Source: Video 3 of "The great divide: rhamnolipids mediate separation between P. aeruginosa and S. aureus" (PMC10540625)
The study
The authors grow Pseudomonas aeruginosa swarms on soft agar (0.5%) and test how they interact with bacteria or compounds spotted nearby, following both the swarm's branches (tendrils) and the transparent surfactant it secretes.

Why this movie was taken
It tests antibiotic-stressed bacteria of the same species. Untreated wild-type P. aeruginosa was spotted at the centre; P. aeruginosa mixed with tobramycin (0.5 mg/mL, 6 µL drops) was spotted at six satellite positions on a 5.8 cm circle in a 100 mm dish, at 37°C. Left: IRIS, a label-free image of a monitor's grid of white squares reflected off the plate; the blurred grid is the reflection, and its distortions reveal surface relief, including edges of tendrils and surfactant. Right: differential IRIS, the absolute difference between images 30 min apart; bright means change, black means none. One image every 30 min after inoculation for 18 h; 36 frames. No clock or scale bar.

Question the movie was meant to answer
How do the central swarm's surfactant and tendrils behave over time, including near the tobramycin-treated satellite spots?

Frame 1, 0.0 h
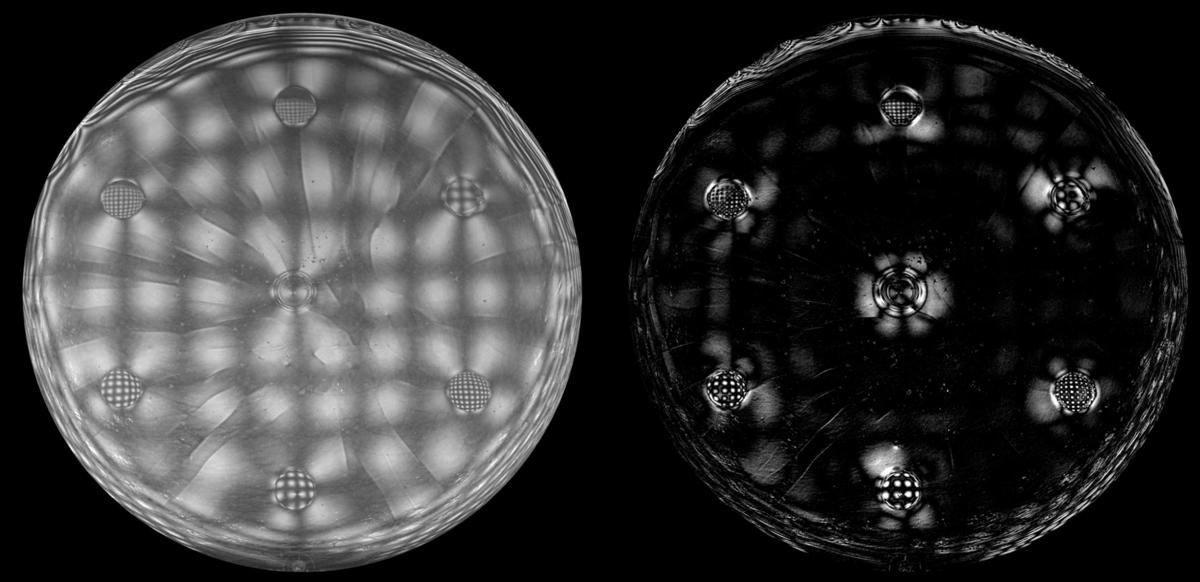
The system is a *Pseudomonas aeruginosa* colony that can become a swarm, a crowd of flagellated cells moving together through a thin liquid film. In other work, crowded cells use quorum sensing, especially the Rhl system, to switch on rhamnolipid production. Rhamnolipids and their HAA precursors lower surface tension, so a transparent surfactant layer usually runs ahead of the cells, which follow as branching tendrils. The six satellites hold the same species mixed with tobramycin, which binds the ribosome and causes mistranslation, stalling growth and often killing cells. Stressed *P. aeruginosa* can release quinolone signals such as PQS, which in earlier studies made swarms turn away. The experiment asks whether surfactant and tendrils both respond to such neighbours, though diffusing tobramycin could itself inhibit the swarm.

At present no swarming is visible. The satellite inocula still stand as domed drops, each mirroring a miniature grid, while the centre shows concentric relief. Change over the 30 min interval is concentrated at these spots and their immediate surroundings, most likely because liquid is soaking in or evaporating and the agar is swelling locally. Between them the agar is nearly unchanged: the radial streaks barely register as change, so they are probably gel texture, and no surfactant front has appeared.

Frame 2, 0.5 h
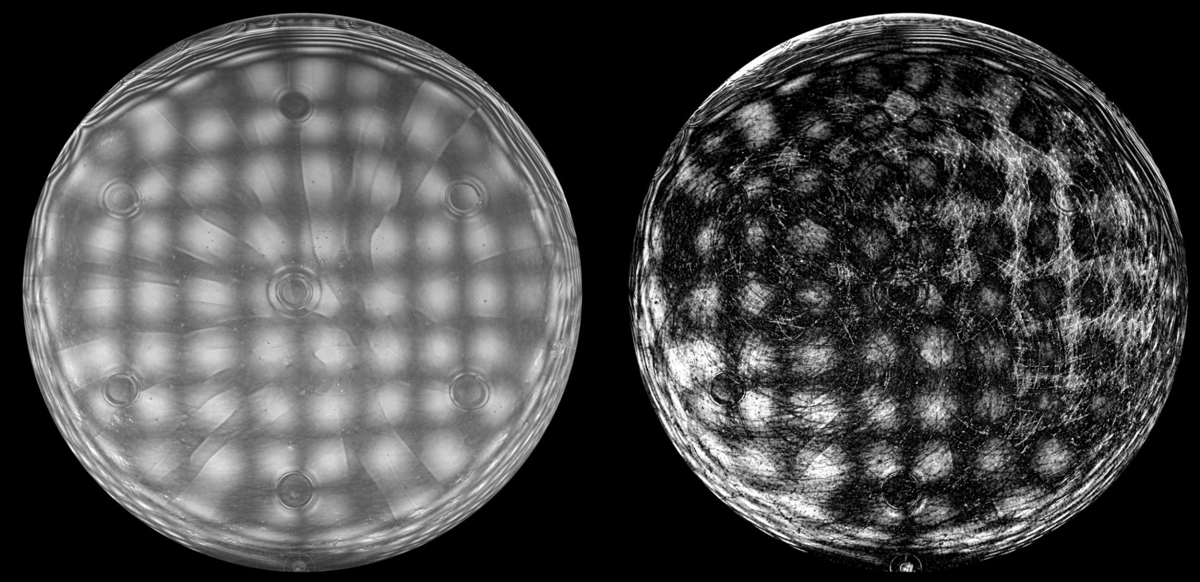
The inocula have been taken up by the gel, leaving the bacteria on the agar surface. The satellites no longer mirror a miniature grid and survive only as low rings, probably slight swelling or drop margins. The central spot keeps its concentric relief, with no surfactant rim or tendrils. Its cells are probably still adapting and too sparse for quorum sensing to drive much rhamnolipid production.

At the satellites, roughly 3 µg of tobramycin per spot can now diffuse into the agar as well as act on the cells. Over half an hour it should travel only millimetres, so it is unlikely to have reached the centre yet.

The plate-wide change follows the reflected grid and fine streaks rather than spreading from any spot, so a change in surface moisture or lighting is likelier than secretion. The first differential already contained the drops' disappearance, so each differential apparently looks forward 30 min; this one would then describe 0.5 to 1.0 h, when the spots themselves barely change.

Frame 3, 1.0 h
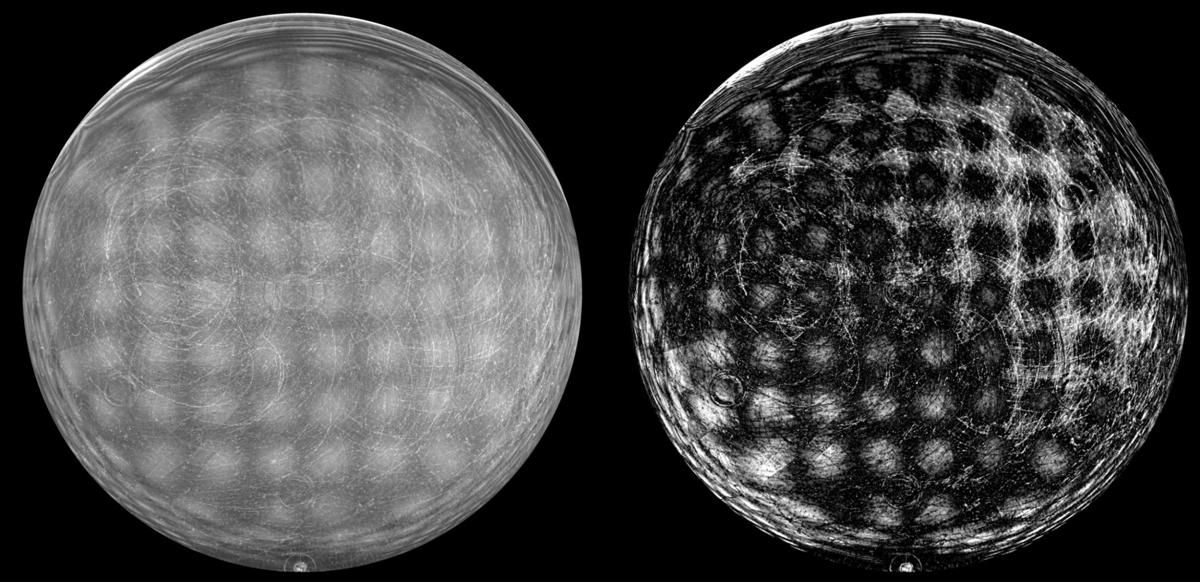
The bacteria show no sign of spreading: no surfactant rim or tendrils surround the central inoculum, and no satellite has visibly expanded. The untreated cells are probably still in lag or their first divisions, short of the density that would favour quorum-driven rhamnolipid production. At the satellites, tobramycin is presumably entering cells and disrupting translation, but killing or stress signalling at this scale would not reshape the agar surface.

The main change is plate-wide and not biological: the reflected grid fades, gel streaks and inoculum rings almost vanish, and fine arcs appear across the dish, so relief near the spots is temporarily harder to read. In this laboratory's published set-up the dish is wire-brushed and the lid is lifted off for each picture (PMC10327653). The arcs are therefore probably brush scratches seen through extra scattered light, from mist on the surface, a lid left in place or stray light. The same streaks and arcs appear in both differentials, as expected if this hazy image belongs to both pairs and the haze is transient.

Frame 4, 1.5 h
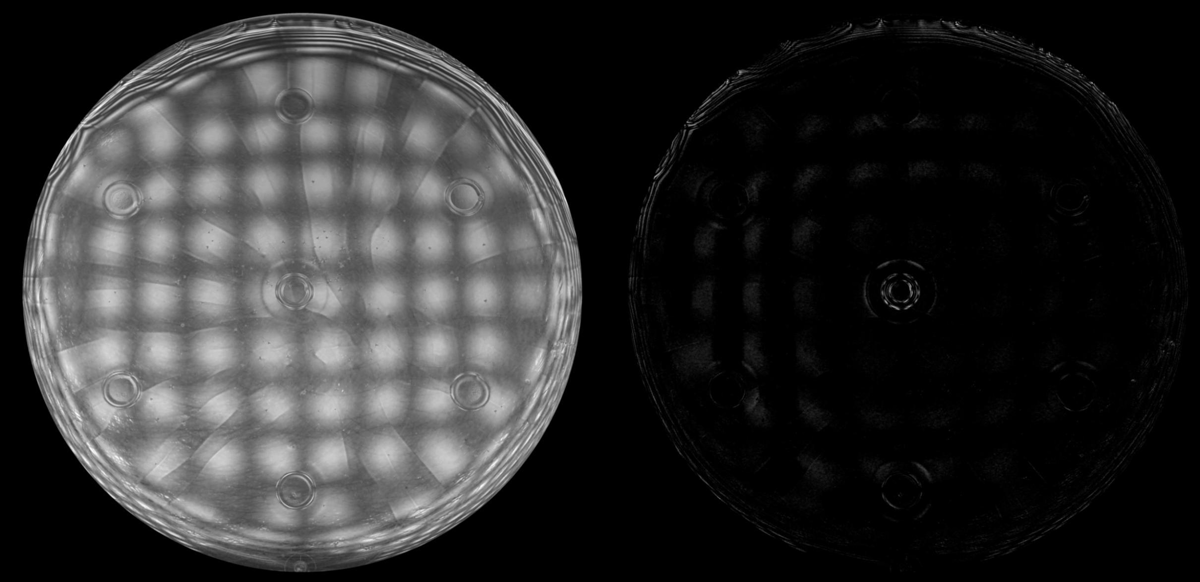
The untreated centre is now the most active site on the plate, the first sign of it diverging from the tobramycin-treated satellites. The fog has cleared, and in the differential the central inoculum shows sharp concentric rings plus a fainter outer arc, whereas the satellites show only weak rims. Growing cells may be drawing water from the gel or beginning to release wetting agents, reshaping the film around them, while tobramycin would hold back such activity in the satellites. Continued gel relaxation after the drop soaked in could look similar, especially if the central drop differed in volume, and faint arcs around the satellites fit such a passive contribution. No separate surfactant front or tendril is visible yet, so this is not swarming.

The nearly black differential confirms the forward-looking reading: comparison with the fogged image would light up the whole dish. This central change therefore belongs to about 1.5–2.0 h.

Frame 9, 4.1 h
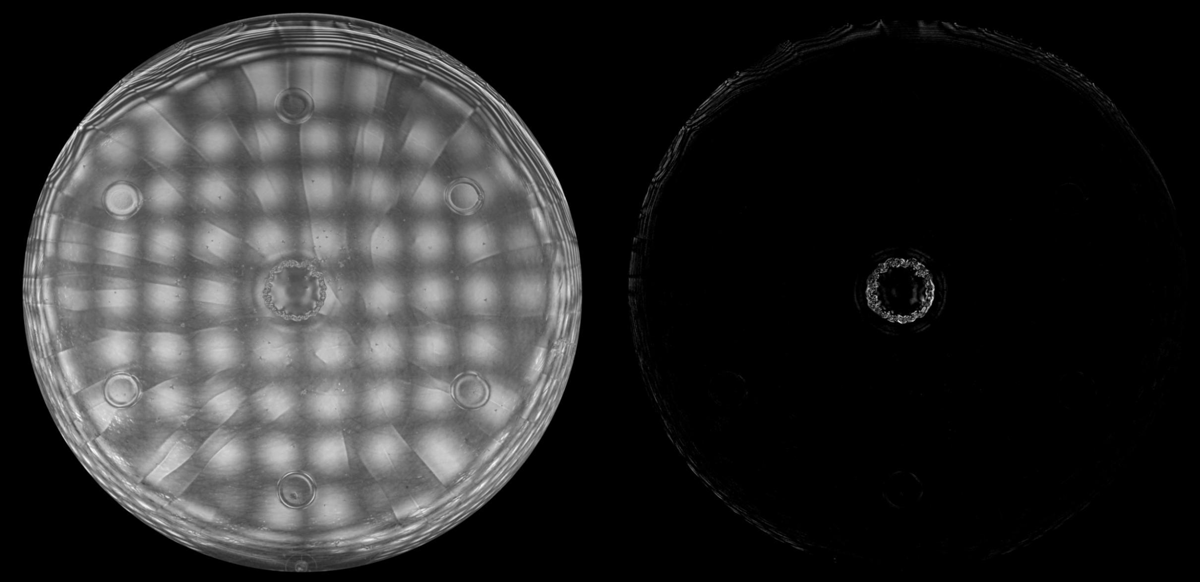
The untreated colony has begun to spread while the tobramycin-treated satellites stay put. Until about 3 h its changes stay within the inoculum's footprint; then a ragged rim breaks out, advancing roughly 1.5 mm in half an hour and about 0.5 mm in the next. Division at a colony edge could hardly move that fast, so passive gel relaxation no longer suffices; liquid must be flowing. The cells have probably made enough surfactant, likely quorum-driven rhamnolipids or HAAs, to wet the agar, and perhaps osmolytes that draw water from it.

The scalloped rim encloses a smooth area that mirrors the grid, as expected of a thin liquid layer. Its small lobes fit a fingering instability, driven by surface-tension gradients or local pinning. Whether cells fill this layer or lag behind a surfactant edge cannot be told here, and there are no tendrils yet.

One satellite's interior flattens by 2.6 h, but none widens, consistent with tobramycin blocking growth and surfactant production. The front is still far from them, so its slowing is probably local.

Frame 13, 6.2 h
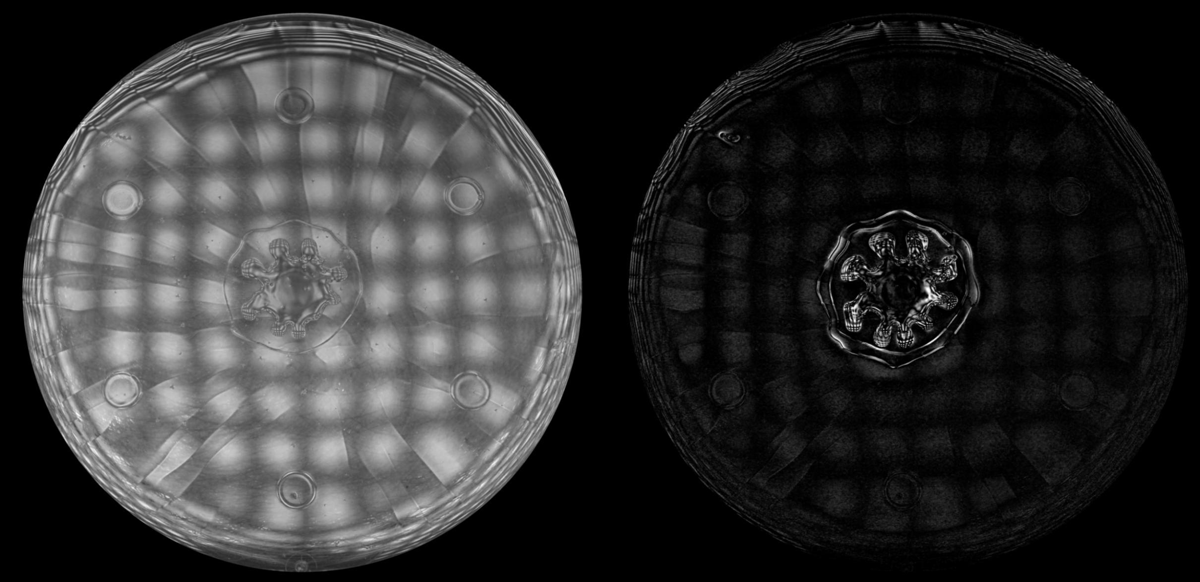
The untreated colony has become a true swarm, with its surfactant and its cell-bearing branches now spreading as separate fronts. From about 4.6 h a smooth, thin-edged film runs ahead on all sides, gaining roughly 1.5 mm per half hour and reaching about 11 mm from the centre. Behind it, the ragged rim, probably the colony's own edge and now the tendril bases, holds almost still, then buds, first on one flank. By 6.2 h eight or nine tendrils stand roughly evenly spaced. Their bulbous tips mirror tiny grids, so they are domed and liquid-rich, probably packed with motile cells. Rhamnolipids and HAAs likely drive the film, and the resulting surface-tension gradients could pull cell-laden liquid into fingers. In other swarms seen by the same imaging, surfactant likewise forms a layer reaching beyond the tendrils (PMC10327653).

The satellites have not spread, and their faint differential signal rises with the whole plate. The film is nearly circular and still well short of them, so it shows no response to them yet.

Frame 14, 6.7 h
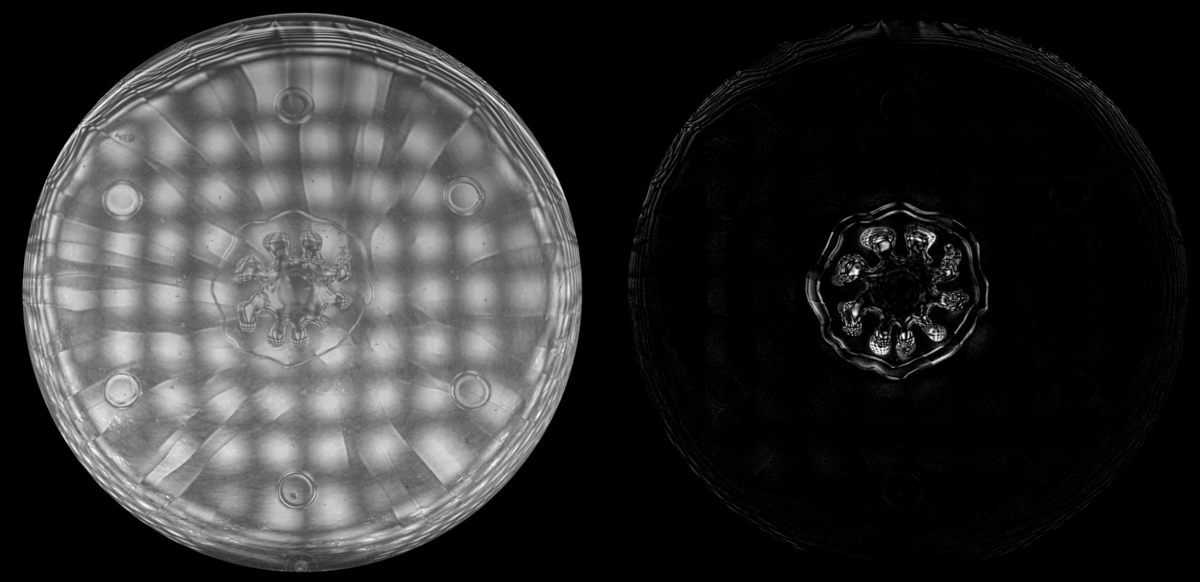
The swarm is now growing mainly at its tendril tips, while the surfactant film keeps its lead. The film edge advances another 1.5 mm or so per half hour, to roughly 12–13 mm from the centre, so secretion probably still matches the demand of a lengthening perimeter.

Behind it, all nine tendrils extend, though unequally: some tips gain nearly as much as the film edge and others about half that. The small late tendril swells into a dome, while several upper tips broaden, a possible prelude to splitting. The tendril bases and old colony change little, and the film between tendrils stays quiet. Cells and fluid are therefore probably being delivered through established branches to mobile fronts, with local repulsion or limited liquid perhaps keeping neighbours apart.

The satellites' faint signal fades with the plate-wide signal, confirming it was not activity of the treated bacteria. They have not spread, and neither front bends in a way that tracks their positions, with about 16 mm still to cross.

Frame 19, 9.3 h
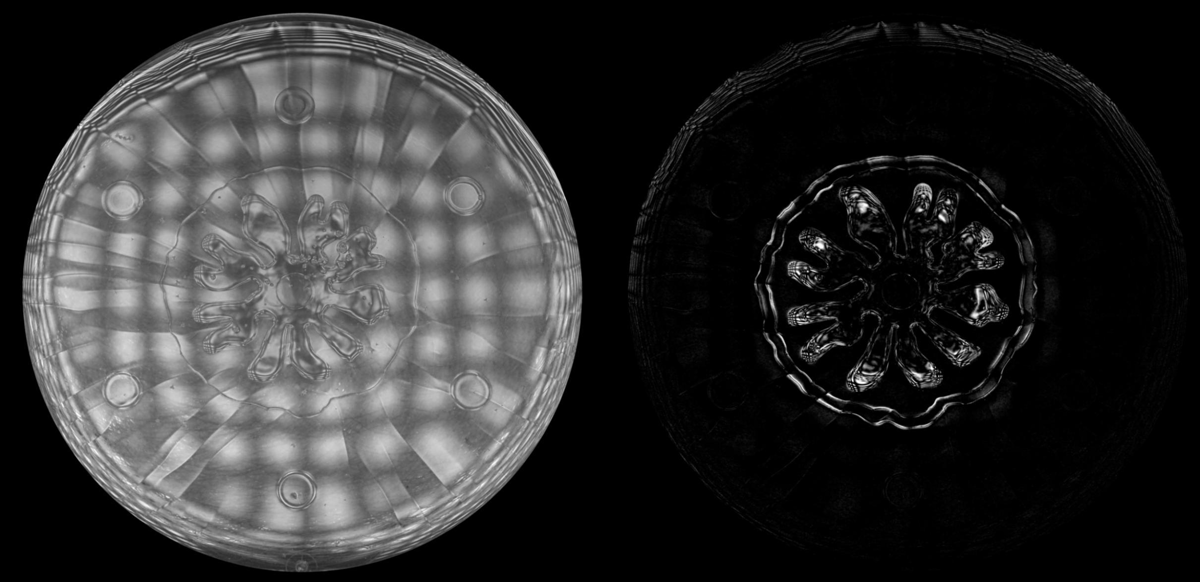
The swarm is now multiplying its tendrils as it grows outward, while its surfactant film keeps expanding at a steady pace. Nine tendrils have become about thirteen: both left-flank tips forked first, with one of the upper pair, and another on the upper right later separated into two. Tip broadening did often precede splitting, although the large upper-left tip widened without forking. Since tip spacing stays near 7 mm despite the larger perimeter, splitting probably fills space as it opens, once a tip grows wide enough to become unstable. Tendril flanks change only weakly, so fluid and cells still probably feed mainly the tips.

The film gains about 1.4 mm per half hour, reaching about 19 mm. Most tips lag slightly more, but the longest nearly match it.

No satellite spreads. The film remains nearly circular, about 10 mm from their centres, and tendrils show no satellite-related bending. Tobramycin has probably diffused only several millimetres, so these fronts may not yet have met much of it.

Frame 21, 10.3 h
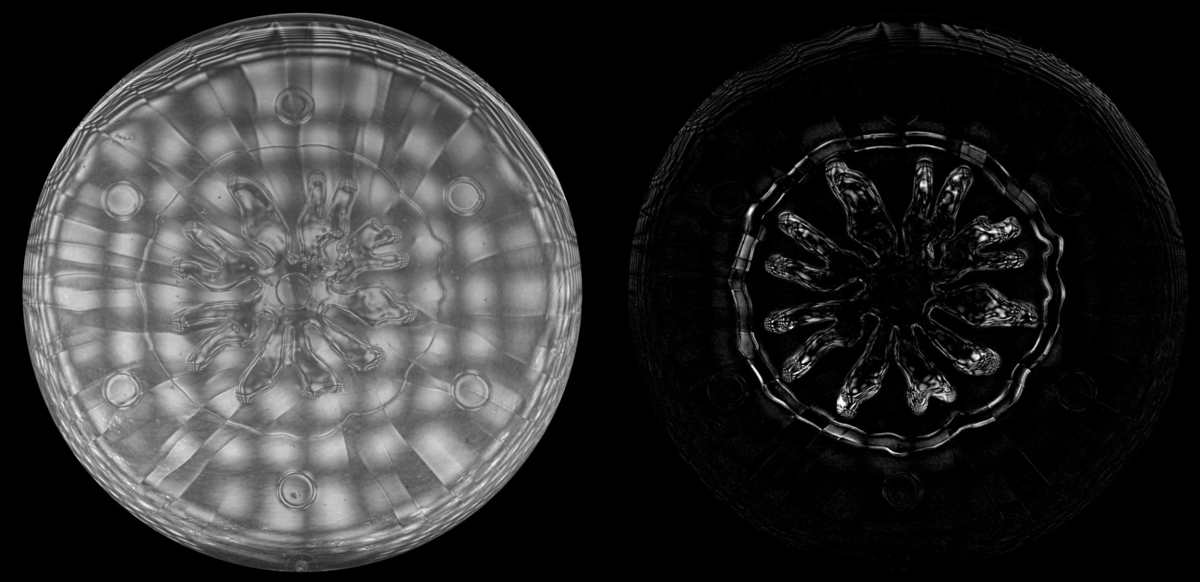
The swarm's surfactant film is moving into the neighbourhood of the treated satellites without slowing. Its 30 min step widens from roughly 1.5 to 2 mm, and it reaches about 23 mm from the centre, 6 mm short of the satellite centres and only 3–4 mm from their rims. A faster edge on a longer perimeter means much more area wetted per half hour. The growing population is therefore probably secreting more rhamnolipid, unless the film is thinning.

All the tendrils lengthen, and one lower tip splits, making about fourteen. Width alone does not dictate branching: the broad right-hand tendril pushes out one corner as a narrow point, and the wide upper-left one narrows at its tip. One lobe probably captures the flow of cells and liquid.

The satellites do not spread. Tobramycin has probably diffused about 5 mm, so the film may now overlie some, yet its waviness does not match satellite positions. Surfactant spreads physically and need not heed an antibiotic; the cell-bearing tips, several millimetres behind, are the real test.

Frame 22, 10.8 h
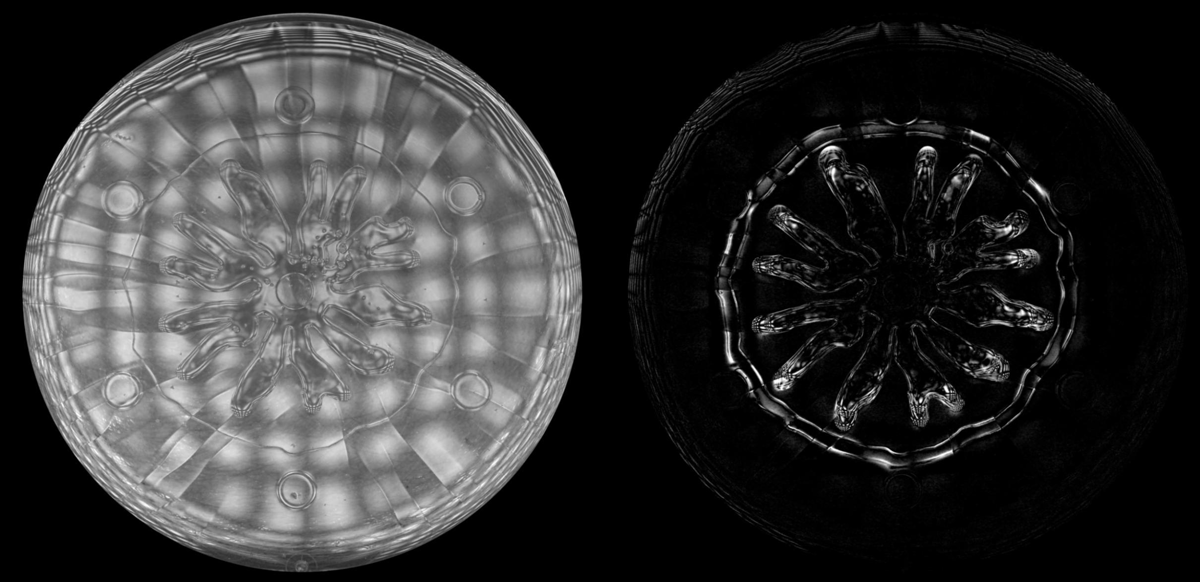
The swarm's surfactant film is now reaching the tobramycin-treated satellites without recoiling. In the plate image its edge gains about 2 mm, to roughly 25 mm from the centre, within a millimetre or so of most near rims. The forward-looking differential puts it against the top satellite, whose near rim lights up as a short arc, and close to several others by about 11.3 h. The film has no broad flattening facing the satellites, so nothing they release resists wetting from afar. Whether the drop margin itself, or a substance concentrated there, resists it cannot be told until contact.

All fourteen tendrils lengthen, many by 1.5–2 mm, and no new fork appears. Both lobes of the lower fork advance while the cleft between them stays nearly still. On the upper right, however, the inner shoulder stalls as its neighbour pushes on, supporting competition for flow.

The satellites have not spread. The tips remain several millimetres from them and run straight, so a cellular response to tobramycin or stress signals is still untested.

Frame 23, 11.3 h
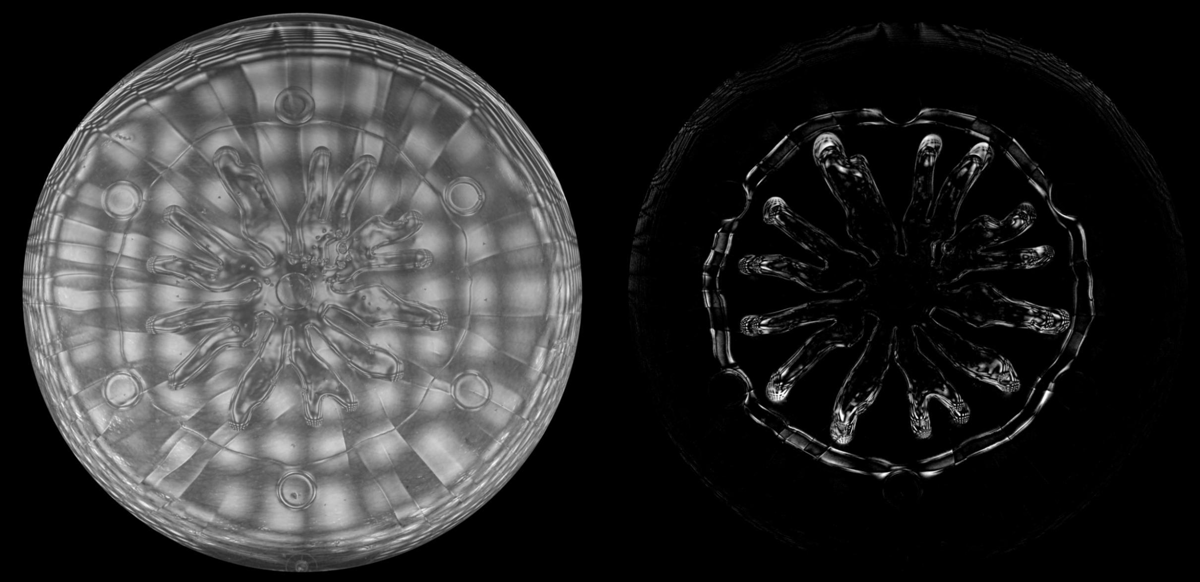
The swarm's surfactant film is now being held up at the treated satellites, but only locally. It reaches roughly 27 mm from the centre, and the forward-looking differential shows indentations in the advancing edge beside the satellites, clearest at the top, bottom and upper flanks. There the edge lags at the drop rims, while in the gaps it gains about 2 mm and starts to pass on either side. The indentations are about a satellite wide, so a far-reaching repellent is unlikely. Liquid could be pinned at the raised margin, or a substance confined to the spot could resist wetting. The margin alone is a weak explanation: in the same study's PQS movie the film ran straight past a PQS-free drop but was indented at drops containing PQS.

The tendrils keep extending at their tips, and the lower fork deepens as its lobes advance past a nearly still cleft. Those on the right run outward between satellites and are among the fastest. The upper-right tip gains less, but unequal growth predates contact. No tip has clearly turned aside, and the satellites have not spread.

